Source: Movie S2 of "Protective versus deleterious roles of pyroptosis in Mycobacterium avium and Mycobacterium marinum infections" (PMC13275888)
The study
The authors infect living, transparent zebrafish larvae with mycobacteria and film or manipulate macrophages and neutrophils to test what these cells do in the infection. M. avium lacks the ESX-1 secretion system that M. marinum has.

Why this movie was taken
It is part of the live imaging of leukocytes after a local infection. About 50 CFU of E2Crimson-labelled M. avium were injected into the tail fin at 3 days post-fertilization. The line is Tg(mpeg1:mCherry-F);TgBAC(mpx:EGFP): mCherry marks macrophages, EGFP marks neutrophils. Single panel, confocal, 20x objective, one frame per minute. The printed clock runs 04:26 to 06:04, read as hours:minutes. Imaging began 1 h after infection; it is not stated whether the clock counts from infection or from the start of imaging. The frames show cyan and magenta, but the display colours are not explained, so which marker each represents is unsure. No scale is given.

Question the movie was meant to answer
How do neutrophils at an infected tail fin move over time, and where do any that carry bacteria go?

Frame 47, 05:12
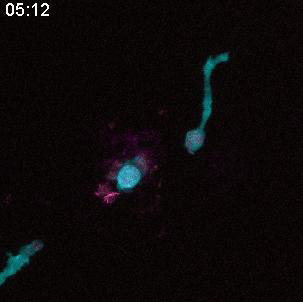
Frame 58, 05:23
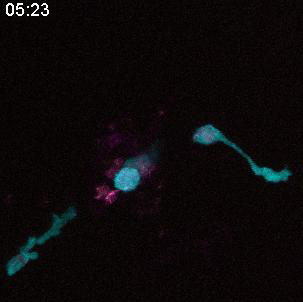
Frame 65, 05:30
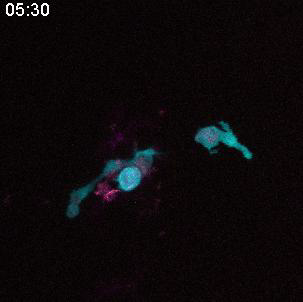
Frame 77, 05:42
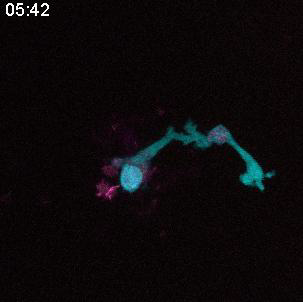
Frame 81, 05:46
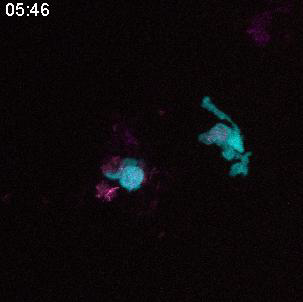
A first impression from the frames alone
Arm direction changes from erratic to persistent, and survives a collapse. Seen: before about 05:13 the dominant arm keeps changing bearing. From 05:16 to 05:42 almost every sampled frame shows an arm on nearly the same outward, slightly bent bearing. The cell becomes compact at 05:36, yet by 05:38 an arm has regrown on that bearing beside a second one. The notes stress rapid turnover and do not describe this change. Inference: the cell may have gained a polarity memory, a stable outside cue or a physical track. The change roughly follows the third neutrophil leaving view and a very faint second-label signal appearing on that side, which may be coincidence.

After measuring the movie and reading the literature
One neutrophil arm keeps retracing a fixed route
In one infected white blood cell in a zebrafish tail fin, 22 of 27 one-minute frames showed a long arm on the same curved route, the arm came back to it after all three complete withdrawals, and the route stayed in place while the cell body moved.

Limits first: this is one cell in one larva, in projected images, with the change point chosen from the data. The decisive comparison could not be repeated in another movie, and nothing that could act as a guide was imaged.

The neutrophil to the right of the infection site is almost stationary but repeatedly throws out and withdraws a long arm. The first reader saw the arm settle on one outward bearing after 05:16 and regrow after a collapse. I measured every frame.

The switch of direction is real: the best change point is frame 50, or 53 for the arm base, with p at most 0.014 even for eight-minute blocks. From then to frame 76, 22 of 27 frames have a long arm on one bent route. The withdrawals are real too: brightness on the route falls to background, and the arm returned after 3 of 3.

'Erratic, then persistent' does not hold. In the first 25 minutes the arm base was as focused, pointing up and right, and arms reused paths then as well. Only the next 25 minutes were scattered. Large jumps were 15 of 44 steps before and 7 of 25 after. The cell went from one preferred route, through a searching period, to another, which it left after about frame 90.

What is conserved is position, not bearing. As the body moved about 13 px the bearing rotated, and arms stayed on the same curve in the image: 1.5 px apart, against 10.6 px aligned on the cell. A bearing carried by the cell predicts the opposite. The curve had been probed at frames 33-36. A Movie S1 neutrophil, apparently in the same larva, has 10 of 10 long arms on one line in frames 31-49, but moves too little to repeat the test.

I infer an outside guide fixed in tissue: a gap, a fibre or a self-made passage. This is untested, and other neutrophils hardly use the route. A distant cue remains possible. The proposed triggers have little support.

Fig. 2b shows this cell as a reverse-migrated infected neutrophil; the paper does not discuss its arm in what I read. The nearest paper opened shows path reuse on patterned surfaces; neutrophils opening paths and failing to retract when infected are also known. What is new is a single in vivo example.

By-product: in Movie S4 this cell breaks apart at about 06:40-06:44 with a macrophage present. Its body had moved about 20 um net during Movie S2, so its label as a reverse migrant deserves care.

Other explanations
1. Distant soluble cue or a cell beyond the tip: about 0.15. For: a fixed far target also rotates the bearing. Against: it does not by itself predict a shared bend near the cell; no bright macrophage lies near the route in the Movie S3 frames viewed (314, 320, 330, 342), but not every frame was checked.
2. Polarity memory carried by the cell as a fixed bearing: about 0.10. For: 3 of 3 returns. Against: cell-relative overlap is 7 times worse, and arms grew upward in 52, 67 and 71-72. Memory that only biases choice among outside routes is not excluded.
3. Drift, focus or an arm never fully withdrawn: about 0.03. Not detected, although a strand below detection remains possible.
4. Something else: about 0.02.
Triggers: the third neutrophil's departure is doubtful, since it is back in view by about frames 57-58 while the route persists; no formal test. The faint second-label signal along the route looks like a halo around the bright arm in the mean red image (by eye); no formal test.

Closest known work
Nearest: PMC8257581 (opened by keyword). Cells in culture leave long-lived footprints and re-run their own paths. Same: repeated retracing. Differs: patterned surfaces, whole-cell movement, not neutrophils in tissue. What is left as new: one in vivo example at the level of an arm that fully withdraws and returns.
PMC12140350 (opened by keyword): zebrafish neutrophils push protrusions between skin cells, and in deformable channels pioneers open a path that trailing cells use faster. Differs: no repeated regrowth by one arrested cell.
PMC9630475 (opened by keyword): Helicobacter-infected human neutrophils elongate through failed rear retraction. Differs: in vitro, other bacterium, no route reuse.
PMC8298094 (opened by keyword): zebrafish neutrophils stretch and release fragments in swarms; relevant only to the later fate.
PMC8595366 (abstract only): the rear of strongly polarized neutrophil-like cells resists redirection.

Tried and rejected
Rise in directional persistence as the main effect (R nearly unchanged with all frames counted, jump rate 15/44 against 7/25). Residual arm during collapse (not detected). Image drift. A highway shared with other neutrophils (only frame 452). Path reuse special to frames 50-76: rejected, since nearest-path distance with a gap of 3 or more frames is also small in frames 5-25 (0.86 px, 94% of 18 under 4 px; frames 26-49 5.08 px, 44%; frames 50-76 0.59 px, 100% of 22), though the cell-relative comparison was not made there. Tissue-fixed test in Movie S1 (soma moves too little). Eight literature searches found no matching in vivo report, which is a limited search.

